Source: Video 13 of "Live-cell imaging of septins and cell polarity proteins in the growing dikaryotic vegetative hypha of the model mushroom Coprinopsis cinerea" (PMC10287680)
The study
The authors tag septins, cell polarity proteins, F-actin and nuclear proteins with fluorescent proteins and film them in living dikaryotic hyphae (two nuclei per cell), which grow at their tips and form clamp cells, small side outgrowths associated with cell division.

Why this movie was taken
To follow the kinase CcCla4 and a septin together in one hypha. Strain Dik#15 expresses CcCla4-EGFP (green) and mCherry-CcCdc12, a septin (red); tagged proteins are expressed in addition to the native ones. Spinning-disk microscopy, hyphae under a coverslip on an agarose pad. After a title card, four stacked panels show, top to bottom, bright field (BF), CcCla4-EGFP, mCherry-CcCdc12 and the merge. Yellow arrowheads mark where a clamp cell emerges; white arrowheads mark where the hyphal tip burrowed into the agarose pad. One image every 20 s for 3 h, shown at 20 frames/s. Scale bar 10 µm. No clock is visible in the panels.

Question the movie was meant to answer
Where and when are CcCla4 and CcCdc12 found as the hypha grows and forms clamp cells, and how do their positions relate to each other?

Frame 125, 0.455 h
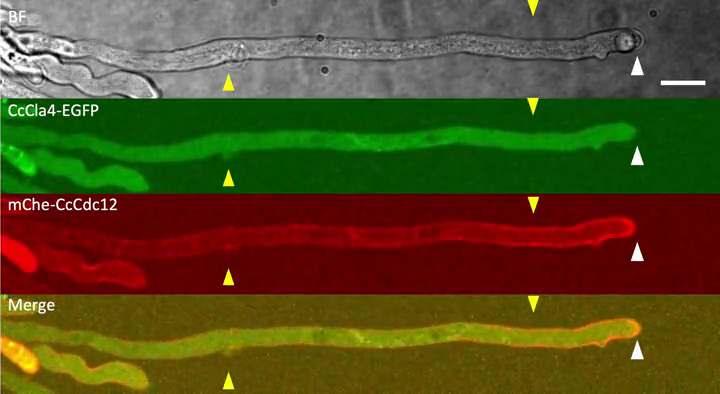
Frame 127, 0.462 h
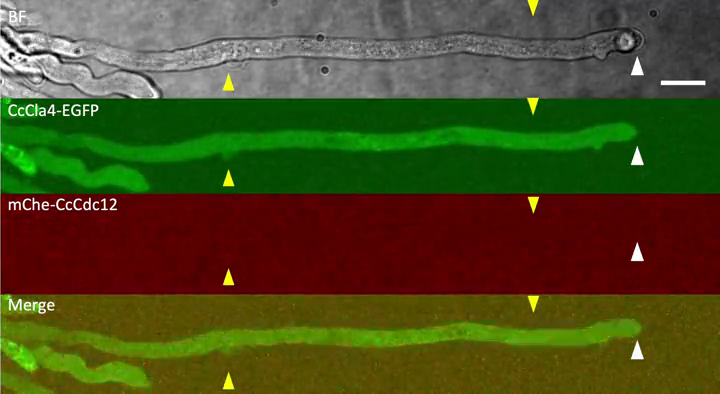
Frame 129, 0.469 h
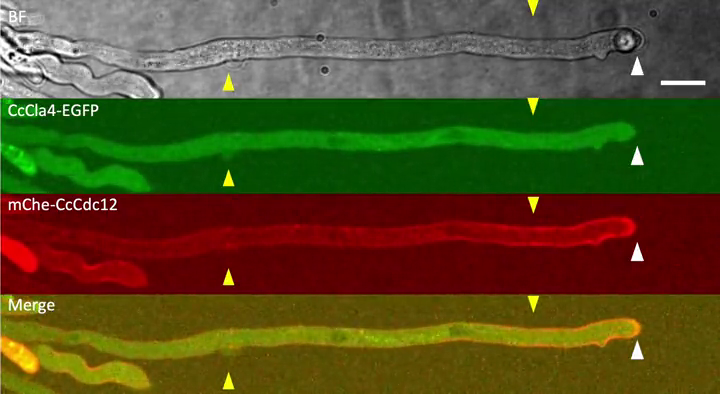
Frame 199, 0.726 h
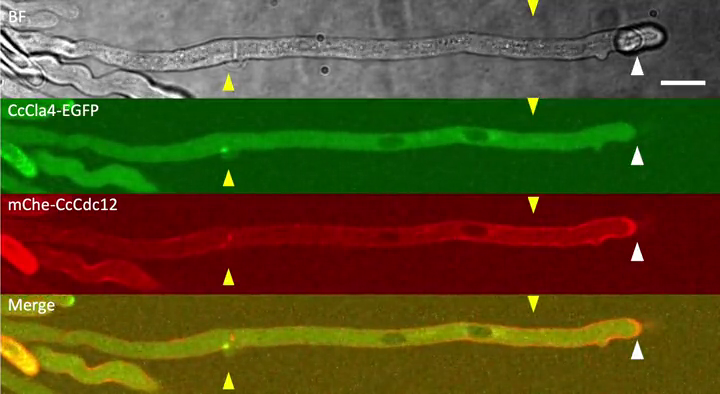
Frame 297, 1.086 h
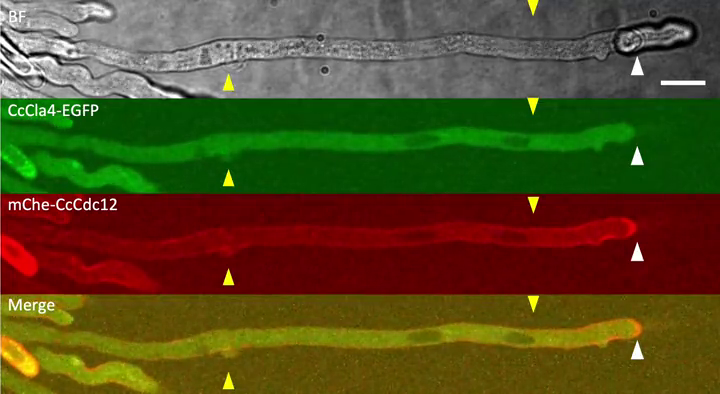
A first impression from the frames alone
Kinase and septin both leave the clamp as the probable nuclei lose their barrier, then return in reversed order for septation. Seen: at both sites CcCla4 leads in clamp outgrowth. The two exclusion zones then fill in abruptly (near 0.29 h and 2.36-2.38 h), and CcCla4 disperses within minutes. The septin flank lines fade too, although a septin patch remains at the rear clamp. New septin spots then form first (about 0.50 h and 2.55 h), and CcCla4 returns just behind them (about 0.58 h and 2.64 h). Inference: mitotic entry may reset the polarity machinery from outgrowth to septation, with septin rather than kinase leading the second phase. The repeat within one hypha makes coincidence less likely.

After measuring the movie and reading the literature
Kinase and septin regroup after clamp outgrowth
At both clamps in one mushroom hypha a kinase leaves, and a septin largely fades, around the time the nuclei appear to open; they then reappear at two different structures (septin at the new cross-wall, kinase at the neighbouring fusion peg), as the paper already describes.

What could not be tested comes first. No movie combines a nuclear marker with the kinase and septin, and nothing here is arrested, so no cause is tested. I measured two clamps in one hypha, plus one clamp in the other kinase-and-septin movie opened.

A dikaryotic Coprinopsis hypha grows a backward-hooking clamp, divides both nuclei, walls itself off and raises a subapical peg for the clamp to fuse with. The first reader proposed that mitosis resets the machinery from outgrowth to septation, with septin now leading the kinase.

The dispersal is real. In 2 of 2 clamps CcCla4 leaves around the time the dark zones fill: at the rear while they fill (frames 79-87), at the front about 3.5 minutes after a one-image jump at 649-651. Septin fades only partly: the rear patch starts falling before filling and never fully leaves.

The claimed order is weaker. By eye septin dots come first at both clamps. By threshold neither clamp shows a lag: the rear septum bar starts at 151-155 against CcCla4 at 151, and the tested front septum positions at 715-733 against 713. The early front spot at 697-709 is small and fluctuates.

The interpretation fails on place. In 2 of 2 clamps the returning kinase is off the septum and has its own septin patch, which starts later (161-165 against 151; about 733 against 713, noisy). Septin at the cross-wall was compared with kinase at the peg.

Movie 14 shows the opposite septation order in its one clamp: a CcCla4 cloud from about frame 103, peaking near 113, and a CcCdc3 bar visible from about 142, though my septin-bar series there is weak. Against a kinase-first rule, Movie 13 shows no such cloud before the ring in 2 of 2 clamps, which fits the paper's word 'occasionally'. Movie 3 repeats the septin half at one clamp.

The paper reports these events. Figure 5d: CcCla4 gone, CcCdc12 as a ring; 5e: CcCla4 at the subapical peg with CcCdc12; 5f-j: kinase before ring; Figure 6 draws the sequence. The text says peg CcCla4 follows the start of ring contraction and that loss of dark nuclei suggests envelope opening.

What is left is fine timing. In one Movie 9 clamp Spa2 left about 20 frames before nuclear Sumo fell, while CcCla4 here left at or after filling. Whether mitosis or the end of clamp growth removes the kinase is undecided.

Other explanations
(a) Mitotic entry resets the machinery and septin leads the kinase into septation. For: kinase loss near filling 2 of 2; septin ring with no prior kinase cloud in 2 of 2 clamps here. Against: the second kinase spot is off the septum 2 of 2; no threshold lag 0 of 2; Movie 14 opposite 1 of 1; lag from filling to kinase loss differs (about 1 against about 3.5 min). About 4%. (b) Cause of the kinase loss: clamp-tip growth stopping, e.g. on wall contact, with mitosis only coincident. For: kinase loss after filling at the front; clamp-tip Spa2 lost about 20 frames before nuclear Sumo in 1 of 1 clamp, Movie 9. Against: no arrest test. About even with a mitotic trigger; untested. (c) Focus, bleaching or dropouts: about 2%; local changes with near-stable cytosol. (d) The returning CcCla4 is a septation pool out of register: about 2%; the offset and matching septin patch recur 2 of 2.

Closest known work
Nearest, opened: PMC10287680 (source), same movie, same events and order; what is left as new is only minute-scale lags at 2 clamps. PMC7554666 (opened, passages; Candida albicans): links Cla4, septin rings and nuclear division in hyphae; no clamp, and no dispersal at mitosis in the passages read. PMC2946335 (opened, passages; Ustilago maydis): septin collars and tip bands over the cell cycle; no Cla4 match in the passages returned. PMC3265482 and PMC4916205 were seen only as search listings, not opened, and are not used as evidence.

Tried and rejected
Movie 3 normalised series failed (cytosol box missed the hypha), so Movie 3 rests on kymograph and frames. Movie 14 clamp-tip kinase loss not testable; its septin-bar series is weak. Threshold onsets did not support a septin-first lag at either clamp. Stepwise loss ending with septin, in my first draft, was dropped because the rear septin begins to fall before filling. Dropouts, bleaching and cytosol shifts do not explain the sequence.

